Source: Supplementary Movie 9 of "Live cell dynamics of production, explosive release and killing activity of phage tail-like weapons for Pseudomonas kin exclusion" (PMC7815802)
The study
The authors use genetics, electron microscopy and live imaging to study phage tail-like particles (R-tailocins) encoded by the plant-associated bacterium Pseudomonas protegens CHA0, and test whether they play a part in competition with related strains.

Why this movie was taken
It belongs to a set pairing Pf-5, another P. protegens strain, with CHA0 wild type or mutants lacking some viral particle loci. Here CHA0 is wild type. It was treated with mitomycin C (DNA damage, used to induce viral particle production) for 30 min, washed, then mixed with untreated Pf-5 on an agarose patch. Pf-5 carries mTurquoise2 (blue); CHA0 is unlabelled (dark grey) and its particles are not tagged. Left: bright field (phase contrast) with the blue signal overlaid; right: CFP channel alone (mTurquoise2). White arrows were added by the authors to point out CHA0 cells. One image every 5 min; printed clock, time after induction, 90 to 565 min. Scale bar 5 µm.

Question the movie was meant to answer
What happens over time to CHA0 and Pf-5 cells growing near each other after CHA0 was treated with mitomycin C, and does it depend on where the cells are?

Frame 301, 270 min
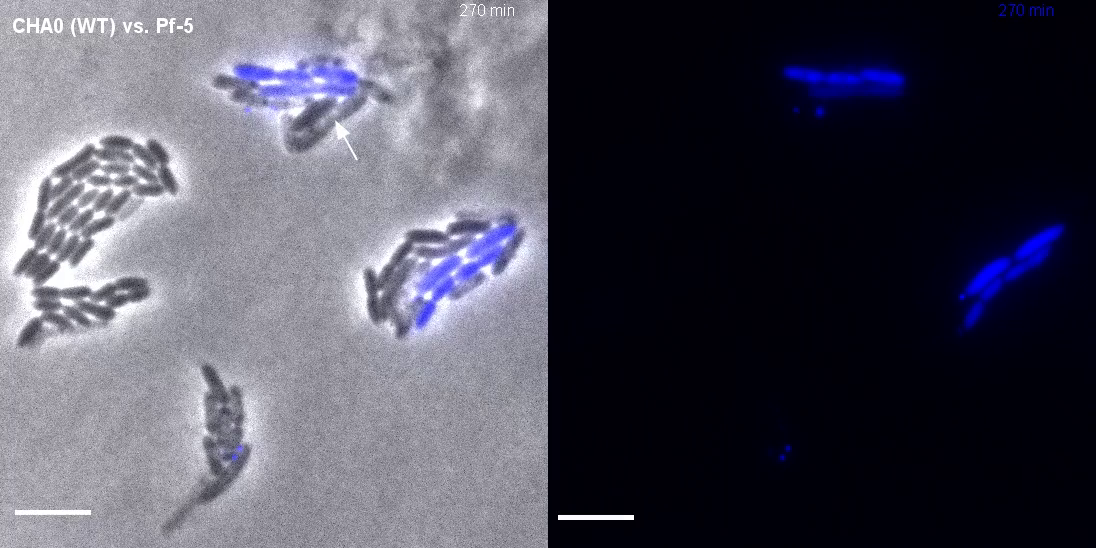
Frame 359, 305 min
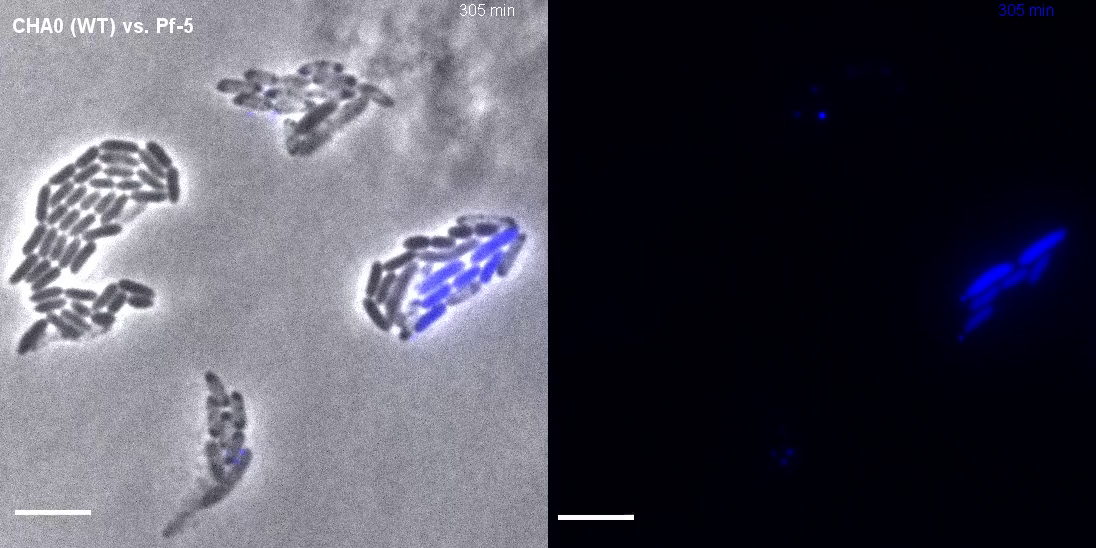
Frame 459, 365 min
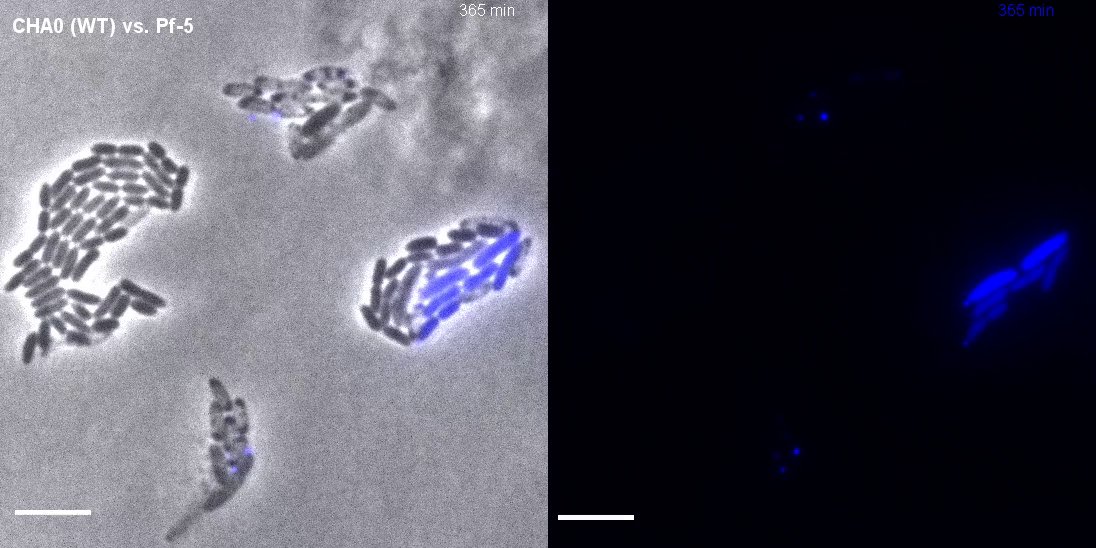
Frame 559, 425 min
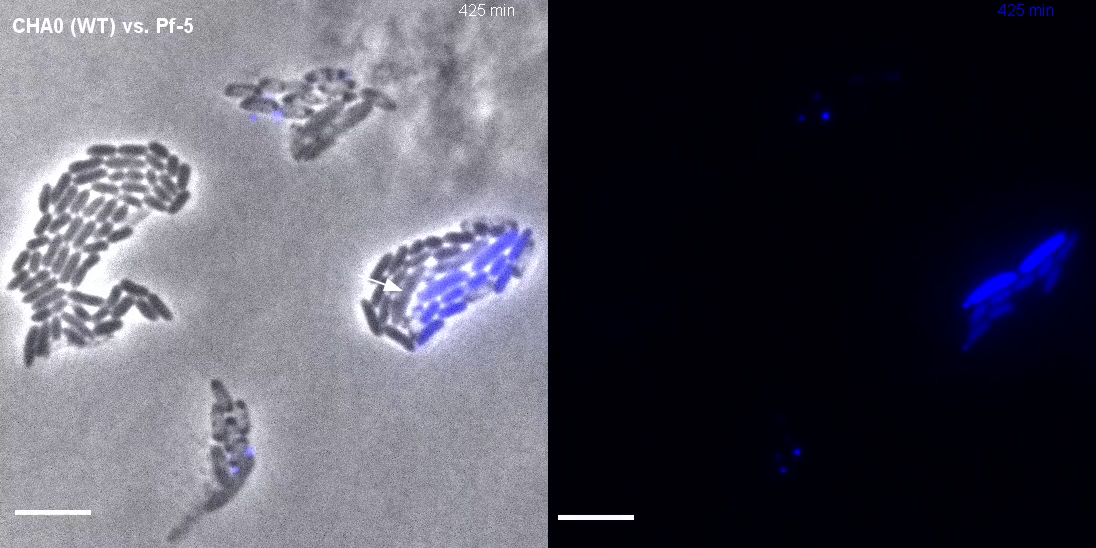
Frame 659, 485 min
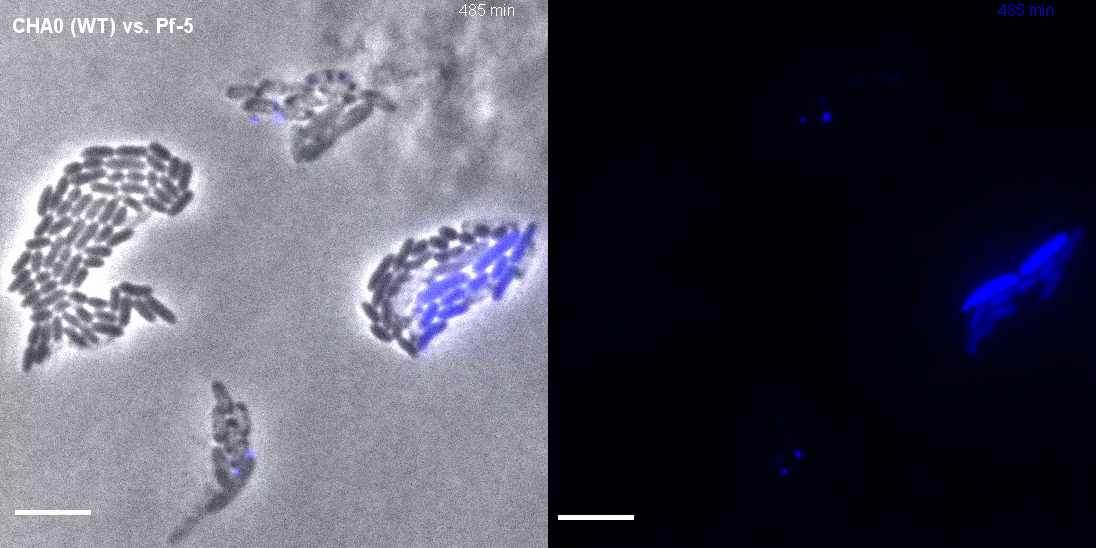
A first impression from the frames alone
Two Pf-5 survivors become broad, tapered and very bright without elongating, and one divides after hours. Seen: from about 255 min these two cells grow brighter and look wider than their sisters but hardly lengthen. One constricts at midcell at about 545 min and is two halves by 565. Established: a DNA damage response that blocks division usually gives long filaments. Inference: broad but not long suggests that elongation itself was impaired while protein synthesis went on, for example by a sublethal envelope hit or partial depolarisation disturbing the cell-wall elongation machinery. This could be recovery from a non-lethal tailocin strike, which single-strike killing models do not predict. Glare from bright signal may exaggerate the width.

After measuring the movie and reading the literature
Some attacked bacteria stop growing but survive hours
Among target bacteria beside neighbours that burst and release toxic phage-tail particles, two related cells stopped lengthening and dividing and grew far brighter than their relatives, yet stayed intact for about five hours, and one of them finally split in two; their apparent swelling is mostly glare in the blue image.

What is missing comes first: nothing here shows that a particle struck these cells. Particles are untagged, blue is saturated, no membrane or stress reporter exists, and there is no Pf-5-alone movie.

Two Pf-5 cells in the right-hand mixed group differ from their relatives. They lie end to end and look like halves of one mother dividing at about 170-180 min, so they may be a single event. Both reach 4.2-4.7 µm by about 255-270 min and hold that length for nearly five hours, while neighbouring Pf-5 divide into shorter, dimmer cells. Both brighten until half of each outline is clipped. One of the two shows a midcell gap in phase at 565 min, absent at 540.

The progressive broadening fails in both cells. In the phase image width stays near 0.72-0.75 µm in one and ends at 0.57 in the other, while the blue profile widens from 1.65 to 1.92 and from 1.45 to 1.80 µm. A small constant excess in the first is not excluded, because sisters' widths are noisy. There is no support for a specific elongation block.

Other movies suggest why the pair matters. In Movie 6, three of three bright objects held their length and were gone by 225 min, one by 195, while two dimmer cells kept growing. In Movie 12, with tailocin #1 only, two adjacent cells stayed bright and undivided; one was lost at about 315-335 min and one remained at 475 min. Movie 11, without tailocin #1, had no outliers, though its display is dimmer. Over the main movie and Movie 12, four long-lived cells gave one late division, one late loss and two undivided.

Some measurements go against a simple arrest-then-brightening story. The left cell was bright at 240 min while still lengthening; the bottom group's area rose as it brightened; a growing cell in Movie 6 became nearly as bright; Movie 10 brightened generally and gave no outliers.

The favoured account, about 55%, is that tailocin #1 stopped growth without opening these cells, and undiluted label accumulated. Dormancy of one lineage and crowding remain possible. Whether the late split is recovery is untested.

The passages and figures opened in the paper, including Fig. 6 and Supplementary Fig. 4, sort cells into live or ghost and do not mention this state; Fig. 5 and Fig. 7 were not opened. The nearest opened paper, PMC8092213, reports tailocin persisters in stained populations. What is left as new is following a few arrested survivors over hours.

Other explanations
1. Glare and saturation make the broadening: about 90% for the width part. For: phase FWHM flat or falling, blue FWHM rising in 2 of 2 cells. Does not explain static length or missed divisions.
2. Spontaneous dormancy or a damaged lineage unrelated to tailocins: about 20%. For: A and B share a mother, so this movie is really one event. Against: two more cells in Movie 12, none in Movie 11.
3. Crowding or nutrient limitation: about 15%. For: interior position, all growth slows late. Against: touching sisters keep dividing; Movie 12 cells sit in an expanding colony.
4. Siphovirus or other prophage effect: about 5%. Against: also seen with the tailocin #1-only strain. 
5. Elongation-machinery block giving broad cells (first reader): about 5%, part of the main explanation if true. Against: no progressive widening in phase; a small constant excess in A is not excluded.
6. Display rescaling: rejected for the contrast with sisters, which dim in the same frames.

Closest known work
PMC8092213 (opened, passages only) is nearest: P. syringae pv. phaseolicola stationary-phase persisters to tailocin. Same: a minority survives tailocin. Differs: stained and sorted populations rather than, in the passages read, time-lapse of individual survivors. Left as new: arrest with brightening followed over hours in four cells, one of which divided.
Abstracts only: PMC12694933, R-pyocins described as a single lethal hit by depolarisation, no surviving hit cells mentioned; PMC2377270, GFP diluted by E. coli division, the same dilution principle, no tailocin; PMC3599342, subinhibitory colicin M, transcription; PMC8319346, genetics of tailocin sensitivity.

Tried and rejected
Phase segmentation merged touching cells and gave no A/B outlines; perpendicular phase profiles replaced it. Automated sister widths first gave two usable cells, then a noisy set with a finer Laplacian pass. Integrated blue was not used because of clipping. Tracking merged A or B with a neighbour or debris at 390 (B), 540 (B) and 555 min (A); ignored. Outlier counting returned nothing for Movie 6, so its cells were listed individually. In Movie 12 late counts of bright cells (7-10) include a glowing dense colony and are not counted as arrested cells. Display change near 275 min (maximum 255 to 246) does not affect within-frame comparisons.

